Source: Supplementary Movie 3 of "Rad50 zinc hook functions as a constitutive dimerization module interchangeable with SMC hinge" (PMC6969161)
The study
The authors use high-speed atomic force microscopy (AFM) to film purified Mre11/Rad50 complexes from human, fission yeast and E. coli in buffer, and ask what shapes they take and how they move. A complex has two Mre11 and two Rad50 molecules; the eukaryotic one can also carry Nbs1. The Rad50 ATPase ends with bound Mre11 form the globular "head"; each Rad50 has a coiled-coil "arm" about 50 nm long, with a zinc "hook" at its far tip.

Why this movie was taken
It is part of the basic description of wild-type human Mre11/Rad50/Nbs1 (MRN), made in Sf9 insect cells; only a portion of the complexes contained Nbs1. The protein lies on bare mica in buffer with ATP. There are no cells and no fluorescent labels: colour shows height, brighter being taller. Single panel, 150 ms per frame, printed clock 0 to 34.5 s. Scale bar 25 nm.

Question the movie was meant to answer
What parts of the human MRN complex can be seen in solution with ATP, and how do they move relative to one another?

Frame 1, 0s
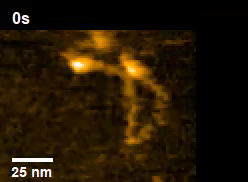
MRN is the complex that detects DNA double-strand breaks, helps tether and trim the ends, and activates the ATM kinase through Nbs1. From other work, ATP binding clamps the two Rad50 ATPase domains together and hydrolysis lets them release, while Mre11 dimerises and supplies the nuclease. The coiled coils are flexible, and zinc held between two hooks can join their tips. Without DNA here, the movie probes how heads, arms and hooks move relative to one another in ATP.

At the start, the two Rad50 arms appear to be joined at their far ends. One runs fairly straight from the head region and the other bows outward and bends back, meeting it about 40–45 nm away, where the hooks should be. The bowed arm is faint and broken in its lower part, probably because it is moving or lies low, so closure there is likely but not certain.

The head end is not one compact globule: two tall bodies sit roughly 30 nm apart, linked by a thin strand. They could be two separated Rad50/Mre11 heads, or one joined head with Mre11 or Nbs1 extended on a flexible tether. A lower patch beyond them is unidentified. One frame cannot choose, but their movement may.

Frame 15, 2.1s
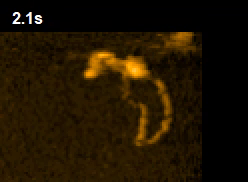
The MRN complex stays joined at its Rad50 hooks while its head end rearranges. Both arms reach the same far tip in nearly every frame, firming up the earlier tentative closure; a break beside the tip at 0.9 s is gone by 1.05 s. They flex between rounded and sharply kinked within fractions of a second, as expected for thermally driven coiled coils, without a single hinge.

Up to about 1 s, the left arm curves continuously into the left tall body, past a clear gap beside the right one, and the right arm enters the right body. Both paths from the hooks are about 60–70 nm long. The earlier "linking strand" is therefore better read as the upper part of an arm, favouring two separated Rad50/Mre11 heads. From about 1.2 s the left arm often seems to meet the right body instead, and the left body moves closer, from roughly 35 to under 30 nm. By 2.1 s the left material is lower, elongated and continuous with the right body.

Two heads may be approaching each other, but one head with Mre11 or Nbs1 on a mobile tether remains possible. ATP is present, yet the movie cannot show whether binding drove this. The unidentified patch has left its place beside the left body; its relation to MRN is unclear.

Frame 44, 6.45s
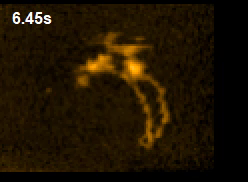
The gap between the two tall MRN bodies fills in while the Rad50 arms keep bowing apart and closing. Extra material stacked beyond the left body forms a third tall body between the two at 3.6 s. From then until nearly 6 s a tall bridge joins left and right bodies, now about 24 nm apart, although a patch separates and moves off at 4.8–5.4 s. The bridge could be mobile Mre11 or Nbs1, or a visiting free protein. Its streaks at 6.45 s suggest movement faster than the scan.

The arms are open at 2.85, 4.2 and 5.7 s, close and nearly parallel at 3.6 and 6.45 s. Such quick, reversible changes fit thermal bending of flexible coiled coils held at the hooks. The hook end is cut off by the scan edge at 3.75–4.05 s. The tips look apart at 4.95 s, but the left arm is barely traced then and they meet again by 5.1 s, so unhooking is not shown.

When the arms are close, the left arm can be followed past the right body toward the left one, most clearly at 3.15–3.6 s. Two Rad50/Mre11 heads, linked mainly through the hooks at first, still fit, although a tether from one head is not excluded.

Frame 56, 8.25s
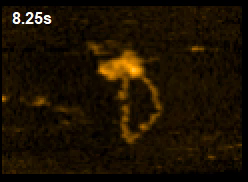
The MRN head end gathers into one cluster while the Rad50 hooks stay joined. The arms leave their near-parallel state by 6.6 s and remain bowed apart, still flexing: the left arm is zigzagged at 6.75 s and almost straight by 8.25 s. Opening along the arms therefore doesn't require unhooking.

From 7.05 s the left arm enters beside the compact right body or at its junction with the left material. Within one frame, by 7.2 s, that material draws in from about 24 to 14 nm and touches the right body. It changes from an elongated strand to a lump, then a ring-like or curled shape at 7.8–7.95 s, and a broad mass at 8.25 s. Such pliability suits flexibly linked Mre11 or Nbs1 better than a rigid Rad50 head, so my preference for two separated heads now looks weaker; two heads coming together remains possible. ATP-driven closure cannot be distinguished from thermal encounter.

Patches farther left appear at changing positions without a lasting connection, probably free protein diffusing on the mica.

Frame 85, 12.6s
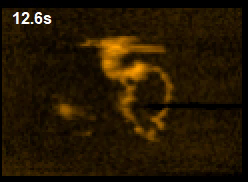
The MRN complex holds a lasting architecture here: a compact body with both Rad50 arms rooted in or beside it, and pliable material attached next to it. That material opens into a ring at 9.75 s, stretches into a chain at 10.5 s, smears by 11.85 s and curls into a hook shape at 12.6 s, while the compact body barely changes. This persistence favours one joined Rad50 head with mobile Mre11 or Nbs1, rather than the two separated heads I preferred at 6.45 s. Because the left arm often enters at the junction, a second head inside the attached mass remains possible. The smearing suggests parts of it move faster than the scan.

The arms touch or cross in their lower third at 9.9 s, with the tips still together, and are rounded by 11.1 s, with no matching change in the compact body, so arm bending seems largely independent of the head. A gap near the hooks at 11.1 s is closed one frame later, as expected for movement between scan lines; lasting separation is not seen.

A diffusing protein meets the left arm from outside at 12.15 s and again, streaking, at 12.45 s, but is clear of it at 12.3 and 12.6 s, so any binding is brief.

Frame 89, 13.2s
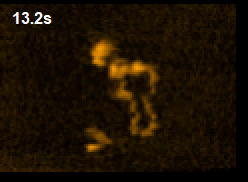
The MRN head now resolves into two lobes lying side by side, each with its own Rad50 arm: by 13.05–13.2 s the left arm enters the left lobe and the right arm the right one, roughly 10–15 nm apart. This weakens my reading of one compact head with both arms rooted in it; two touching Rad50/Mre11 heads now fit better, though one two-lobed dimer, ATP-clamped or not, remains possible.

The mobile material beyond them, streaked until 13.05 s, gathers into a rounded body set off by a narrow gap at 13.2 s. Staying close while changing shape suggests a thin tether, so flexible Nbs1 or part of Mre11 is plausible, but unlabelled height cannot name it.

The arms narrow from a broad loop to nearly touching at mid-length, with tips still adjacent. Streaks beside the left arm at 12.75 s and around the hooks at 12.9 s may be free protein brushing past, or fast arm motion. Earlier narrowings make thermal bending a sufficient explanation.

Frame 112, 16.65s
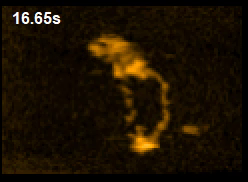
The MRN complex keeps its Rad50 heads together while its arms and attached material move. The two lobes seen at 13.2 s merge into one short, bar-like body by 13.8 s, with an arm leaving each end. They remain in contact afterward, even as the arms open. This supports a joined two-lobed Rad50/Mre11 head over two heads meeting by chance, though ATP clamping and Mre11 dimerisation could both hold it.

The outer material lies across a gap at 13.8–14.4 s, is linked to the head by a thin strand at 15 s, then spreads into a broad, perforated mass against it by 16.65 s. It never wanders off, which strengthens the case for tethered, flexible Nbs1 or Mre11.

The arms blur and seem to come close or cross at 16.05 s, then reopen. The hook region is broken at 14.55 and 15 s but continuous at 14.7 and 15.45 s, so lasting unhooking is again not shown. Protein touches the hooks briefly at 13.35–13.5 s and leaves. A patch then waits beside them to 16.2 s; one frame later, at 16.35 s, it is gone and a tall body caps the previously bare tips, still there at 16.65 s. The hooks have probably picked up a free protein.

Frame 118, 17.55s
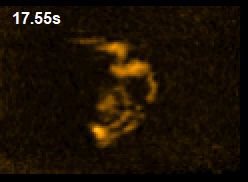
The MRN complex folds along its Rad50 arms while its head and hooks stay joined. The arms go from bowed apart to nearly parallel in their lower halves by 17.4 s. By 17.55 s both bend sharply near mid-length, and the hook end swings roughly 20 nm sideways within one frame. The lower halves swing together and side by side, as expected if the hooks hold them, perhaps with some pairing of the coils nearby. The right arm is broken at the bend, so fast motion may exaggerate the kink.

The tall body at the hooks, weaker at 16.8 s, is there in every later frame and follows the swing, so it is carried by the complex rather than fixed to the mica. The tips were bare before 16.35 s, which points to a bound protein rather than the hook domain standing high. A separate patch drifts from beside the hooks to the left arm, binding unclear.

The bar-like head stays intact through this bending and a visitor at 17.25 s. The outer material reappears on a thin strand at 17.55 s, again suggesting a tether.

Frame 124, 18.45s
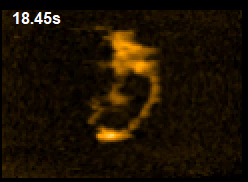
The MRN complex recovers from its fold within one or two frames: the Rad50 arms are open again at 17.7 s, close in their lower halves by 17.85 s, then separate until the right arm forms one smooth bow by 18.15–18.45 s. The mid-length bend is therefore a transient flexure rather than a fixed joint, and thermal motion is enough to explain it.

The left arm is more mobile or less firmly held on the mica: it is smeared at 18.3 s and fragmented at 18.45 s, with a gap before the hooks. Brief unhooking is possible, but gaps just as wide open along the arm itself, so fast motion is the simpler reading.

The tall hook-end body stays, though lower and elongated at 18.15 s, while a separate patch leaves the arms and is gone by 18.15 s. This fits one firmly attached protein and one passing molecule.

The outer material collapses onto the head at 17.85 s and stays in contact, so the left lobe can't be separated from it. Only the right lobe remains distinct, making my two-lobed head less certain.

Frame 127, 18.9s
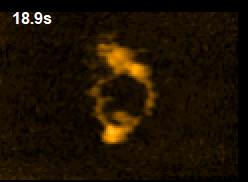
The Rad50 arms settle into an open, rounded loop, still joined at the hooks. The left arm rejoins the hook end by 18.6 s, then can be followed as a thin, kinked line from the hooks toward the left part of the head at 18.75–18.9 s. Its gap at 18.45 s was therefore probably fast motion rather than lasting unhooking, and the small break in the right arm at 18.9 s may be the same.

A low patch inside the loop moves from beside the left arm toward the hooks and then against the right arm. I counted it within the fragmented left arm; it now looks more like free protein diffusing between the arms, though a detached-looking bend of the arm is possible at first.

The outer material contracts from a perforated spread to a compact mass, and two lobes reappear, each apparently with its own arm. This revives the two-lobed Rad50/Mre11 head, although the left lobe still overlaps possible flexible Nbs1 or Mre11.

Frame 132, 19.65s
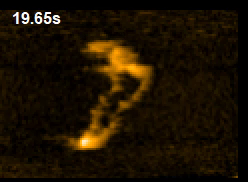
The MRN complex folds from an open loop to closely spaced arms in about 0.3 s, with its Rad50 hooks apparently joined. The arms are still bowed at 19.35 s. By 19.5 s the right arm turns sharply inward near mid-length, and at 19.65 s the lower halves run side by side while the hook end swings sideways, the heads staying put. The right arm is broken at the bend, so movement between scan lines may exaggerate it. The 17.55 s fold was similar, so the middle of the coiled coils may be a preferred flexible region, and I was too quick to dismiss a joint there. Thermal motion remains sufficient.

The patch inside the loop shifts from the left arm to the right and is gone by 19.35 s, fitting free protein, although at 19.2 s it could be a looped part of the right arm.

The head's right lobe keeps its arm, while the outer material splits into two extensions at 19.2 s and then reshapes. This suggests more than one flexible element, perhaps Mre11 regions or Nbs1.

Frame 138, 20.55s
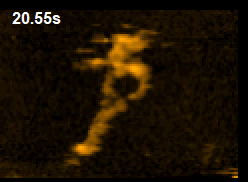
The Rad50 arms now stay paired from mid-length to the hooks for about 0.9 s, whereas the fold at 17.55 s reopened almost at once. Their lower halves merge into one rod at 19.8, 20.1 and 20.4–20.55 s, with only small gaps between them at 19.95 and 20.25 s. Weak contacts between the coiled coils, added to the hook joint, could hold this state. Related complexes show zipped coils in other work, but adhesion to mica could also keep the arms together.

The right arm bends sharply and is repeatedly broken at about the same mid-length position. This strengthens the case for a locally flexible, perhaps partly unwound, segment, though fast motion could also cause the gaps.

The hook-end body persists, while a second patch extends from it by 19.8–20.1 s, lies apart by 20.25 s and remains nearby, suggesting a loosely interacting free protein.

At 20.4 s a gap separates the outer material from a short head body, then they reconnect. This again fits a tethered Mre11 or Nbs1 element, now streaked by movement.

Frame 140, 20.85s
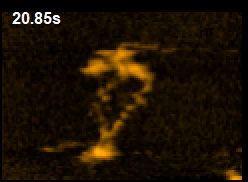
The paired Rad50 arms come apart while their hook ends stay joined. The lower rod is still closed at 20.55 s, looks slightly wider at 20.7 s, and by 20.85 s has opened into two thin arms that meet only just before the hook-end body. Pairing thus lasted about a second and was lost within a frame or two, which suits weak, reversible contacts between the coiled coils beyond the hook joint. Release from the mica could look the same.

The right arm keeps a sharp bend near mid-length after separating, so the bend doesn't depend on pairing; this favours a locally flexible segment.

The nearby patch disappears as the hook-end body grows broader and taller at 20.7 s, so it may have joined it. The arms meet short of that body, which again fits protein attached to the hooks.

The outer material, stacked beyond the head at 20.7 s, swings to the left-arm side by 20.85 s, again like a tethered Mre11 or Nbs1 element.

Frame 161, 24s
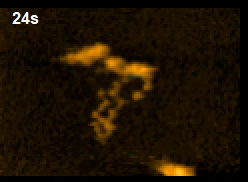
The Rad50 hooks lose their tall companion yet stay joined. That body still caps the paired arms at 21.3 s and is present at 21.75 s, but by 21.9 s only a low patch lies beside the tips, and soon the arms meet at a thin, bare end. It was therefore probably a protein that bound for about 5.4 s and left, and the joint does not need it.

The arms go from a rod (21.3 s) to a wide loop (22.5 s), then back to close, roughly parallel strands by 22.95 s that touch or cross at points through 24 s. Repeated closing fits weak contacts between the coiled coils. The right arm is nearly straight at 22.5–22.95 s and sharply bent again by 23.4 s, so its mid-length region is flexible, not permanently kinked.

The bar-like head persists while the outer material, streaked at 22.95–23.4 s, stretches into a chain by 24 s: a small globule beside the bar, then a long mass. This suggests several flexibly linked Mre11 or Nbs1 parts, although the globule could be the second head lobe.

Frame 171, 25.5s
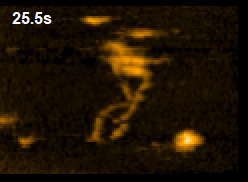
The Rad50 arms cross and pair while the MRN head holds, and their tips flicker between joined and apart. The arms close into a small loop at the tips at 24.45 s and are joined at 24.75–24.9 s. At 25.05 s two ends lie side by side about 9 nm apart, at 25.2 s they are close, and at 25.35 s the lower halves merge into one rod with a single tip. At 25.5 s the ends are again about 9 nm apart. Neither gap outlasts a frame, and gaps as wide and as empty occur within a single arm, so a fast or low hook link explains them as well as unhooking does. In other work the human zinc hook dimer is very stable (PMC9569753), which favours a maintained joint.

The arms touch or cross near mid-length from 24.6 s, narrowly spaced at 25.2 s, zipped at 25.35 s and bowed apart below the contact at 25.5 s, another sign of weak, short-lived coiled-coil contacts. Passing protein touches the hook end at 24.3 s and again lies beside it at 24.6 s, but is clear of it before the gaps.

The bar-like head persists, while the attached chain, probably flexible Mre11 or Nbs1, gathers and collapses against it by 25.5 s.

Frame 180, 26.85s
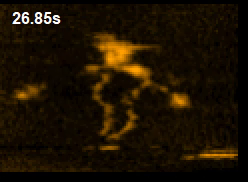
The Rad50 hooks stay together as the arms run through a quick series of shapes. The tips lie close again by 25.65 s and are plainly closed at 25.8 s, one or two frames after the last gap, which fits a joint that was briefly untraced better than ends that had drifted free, although very brief release is not excluded. The small tip gap at 26.85 s is too short to call a release.

The crossed arms separate into a wide loop by 25.95 s, touch along their lower parts at 26.1 s, reopen by 26.4 s, merge at 26.7 s and part again. Such rapid reversals fit weak, short-lived coiled-coil contacts. Both arms are interrupted near mid-length at 26.7 s, where flexible segments probably move fastest.

The right head lobe keeps its arm, while the left arm enters near its junction with the reshaping outer mass, so a second head hidden there remains possible. A diffusing protein nears the right arm, and a thin strand seems to link them at 26.85 s; binding is unproven.

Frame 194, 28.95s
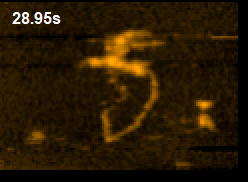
The Rad50 arms trade conformations while the hooks stay mostly joined. From 27.15 to 28.2 s the right arm usually bends sharply and is interrupted near mid-length. At 27.9–28.35 s the arms touch or cross above a small loop at the tips, and by 28.5 s the contact lies nearer the head, making a figure of eight; it is gone at 28.65 s. The contact point thus shifts along the coils, as expected for weak, non-specific pairing. By 28.65 s the right arm is one smooth bow, while the left breaks near mid-length and zigzags by 28.95 s. Each coiled coil thus probably has a flexible mid-length segment that isn't permanently interrupted. The tips look parted at 28.2 s but are joined one frame later.

The head is less solid than I described. At 27.6 s the right lobe, holding its arm, continues through a narrow link into a curved chain ending in a distant globule, and a thin connection shows again at 28.2 s. By 28.95 s the bar shape is back. One Rad50/Mre11 lobe plus flexible Mre11 or Nbs1 fits this, as do two loosely linked heads.

The visiting protein is separate by 27.15 s, so its apparent link was brief at most.

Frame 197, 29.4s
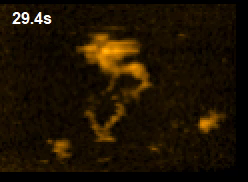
The Rad50 arms switch roles again within about 0.45 s: the left arm, zigzagged and broken at 28.95 s, is a continuous kinked line by 29.1 s, while the right arm goes from a smooth bow to bent and interrupted by 29.25 s. By 29.4 s both are broken near mid-length, which strengthens the case for a fast-moving flexible segment in each coiled coil. The right arm's sharpest bend now lies nearer the head, however, so bending isn't confined to one site. A small gap at the hooks at 29.25 s has closed by 29.4 s, too brief to count as release.

At the head, the right lobe keeps its arm, but the left arm enters the lower link between that lobe and the outer mass, most clearly at 29.1–29.25 s. My "bar-like head" may therefore be one tall lobe plus this link, with the second Rad50 head either in the link or hidden in the outer mass. That mass streaks and spreads, as flexible Mre11 or Nbs1 could.

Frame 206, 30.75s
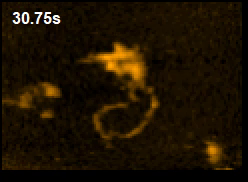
The Rad50 arms move from crossed to a wide loop and then fold again on one side, while the MRN head stays joined. The arms touch near mid-length at 29.55–29.7 s, are clear of each other by 29.85 s and enclose a round loop at 30 s, another short-lived coiled-coil contact. From 30.3 s the left arm is interrupted near mid-length, and by 30.75 s its lower half turns inward toward the stub left at the head. The sharp turn at the break supports a flexible segment there; in other work the human Rad50 coil has interruptions that allow sharp bends (PMC10418313).

A diffusing protein touches the hooks at 29.7 s and lies beside or below them until 30.15 s. The tips look separated at 29.85–30.15 s and again at 30.45 s, but at 30.3 and 30.6 s the right arm runs through the hooks into the left arm as one curve. The flat end of the loop is crossed by only a few scan lines and equally wide gaps open within the left arm, so unhooking is possible but not shown. The joint probably tolerates wide angles, not only the earlier V.

Two lobes with a narrow link persist to 30.6 s, then gather with the outer material into one mass, leaving the second head's identity unresolved.

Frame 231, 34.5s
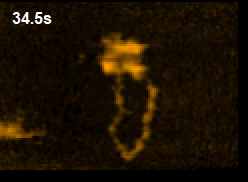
The MRN complex ends as a closed loop with a two-lobed head and small globules beyond it. By 33.9 s two lobes sit side by side, the right continuous with its arm and the left arm entering at the inner end of the left lobe. At 34.05–34.2 s two separate globules stand off beyond both lobes, and by 34.35–34.5 s they are back against the head. This is the clearest sign that the outer material is one or more small bodies apart from the two lobes, probably held on thin tethers and possibly Nbs1 or Mre11 parts; a passing protein could be among them. Two touching Rad50/Mre11 heads plus this material fit better than the one-lobe-and-link reading at 29.4 s.

The tips look about 10 nm apart at 31.35 and 31.5 s and apart again at 33.6 s, but are joined at 31.05, 31.8–31.95, 32.25, 32.85–33.3 and from 33.75 s. The repeated return to closure, and equally wide breaks within the left arm, make untraced links likelier than repeated unhooking.

The left arm folds sharply near mid-length at 32.7 s, bends again at 33.75 s and straightens afterward, while the right bows smoothly until the end. The two arms thus flex largely independently. A body extending past the right lobe at 32.7 s is gone one frame later, probably a visitor.

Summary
The MRN complex works here as a flexible ring: two Rad50 coiled-coil arms run from the Rad50/Mre11 head region and meet at their hooks. At 0 s, two tall bodies lie over 30 nm apart; early arm tracing (to about 1 s, and at 3.15–3.6 s) suggests separated heads, though one head with a tether is possible. The bodies approach, with extra material bridging them from 3.6 s, and from 7.2 s the head region mostly stays clustered, often with two lobes (13.2, 34.2 s). Small globular material, probably flexible Mre11 or Nbs1, stays tethered to it, repeatedly standing off, stretching and collapsing back.

The arms bow, kink and pair within fractions of a second: they fold at 17.55 and 19.65 s, stay paired to about 20.55 s, and cross at 25.5 and 28.5 s. The tips show gaps (25.05, 25.5, 29.85–30.15, 31.35 s), but they always close again within about half a second; the complex ends as a closed loop. Thermal motion is sufficient to explain these changes. What each would do in DNA repair is not tested here.

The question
The movie answers in large part. The arms, their meeting point at the hooks, a globular head region and small globules tethered to that head are visible (13.2, 27.6, 34.2 s). The arms move apart, together and partly independently while the hooks keep bringing them back together (13.2, 19.65 s). Unhooking is not shown: gaps as wide and empty occur within a single arm. In the paper's hook-mutant movie, by contrast, the arms splay tens of nanometres apart.

The head is less certain. The 0–1 s and 3.15–3.6 s frames suggest two heads that can separate; 13.2 and 33.9–34.5 s suggest two touching lobes. Height alone cannot distinguish Mre11, Nbs1 and a second head. Sampled frames of the paper's Mre11/Rad50 movies without Nbs1 show one compact head and no such globules, which fits Nbs1, but those lack ATP too, and the paper's MRN in ATP-γ-S also looks compact. The role of ATP is untested here.

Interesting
First, both arms repeatedly bend or break near mid-length (17.55, 19.65, 29.4 s), although other sites bend too. Interruptions in the human Rad50 coil that allow sharp bends are known from other work (PMC10418313) and could let heads and hooks move independently. I am moderately sure; map curvature across many molecules and rigidify that segment by mutation.

Second, the arms stayed paired beyond the hooks for about a second (19.65–20.55 s), and later contacts came and went at different levels (25.35, 28.35–28.5 s). Weak coiled-coil contacts could favour a closed ring, but mica could also hold the arms. My confidence is low to moderate; compare surfaces, salt and interface mutants.

Third, a tall body appeared on the bare hook end at 16.35 s, just as a neighbouring patch vanished, followed its swings for about 5.4 s, then left while the hooks stayed joined. It is probably a protein, even a free Mre11 or Nbs1, that binds there transiently, though a chance encounter is possible. My confidence is low to moderate; add tagged subunits separately, measure dwell times, and repeat with hook mutants.

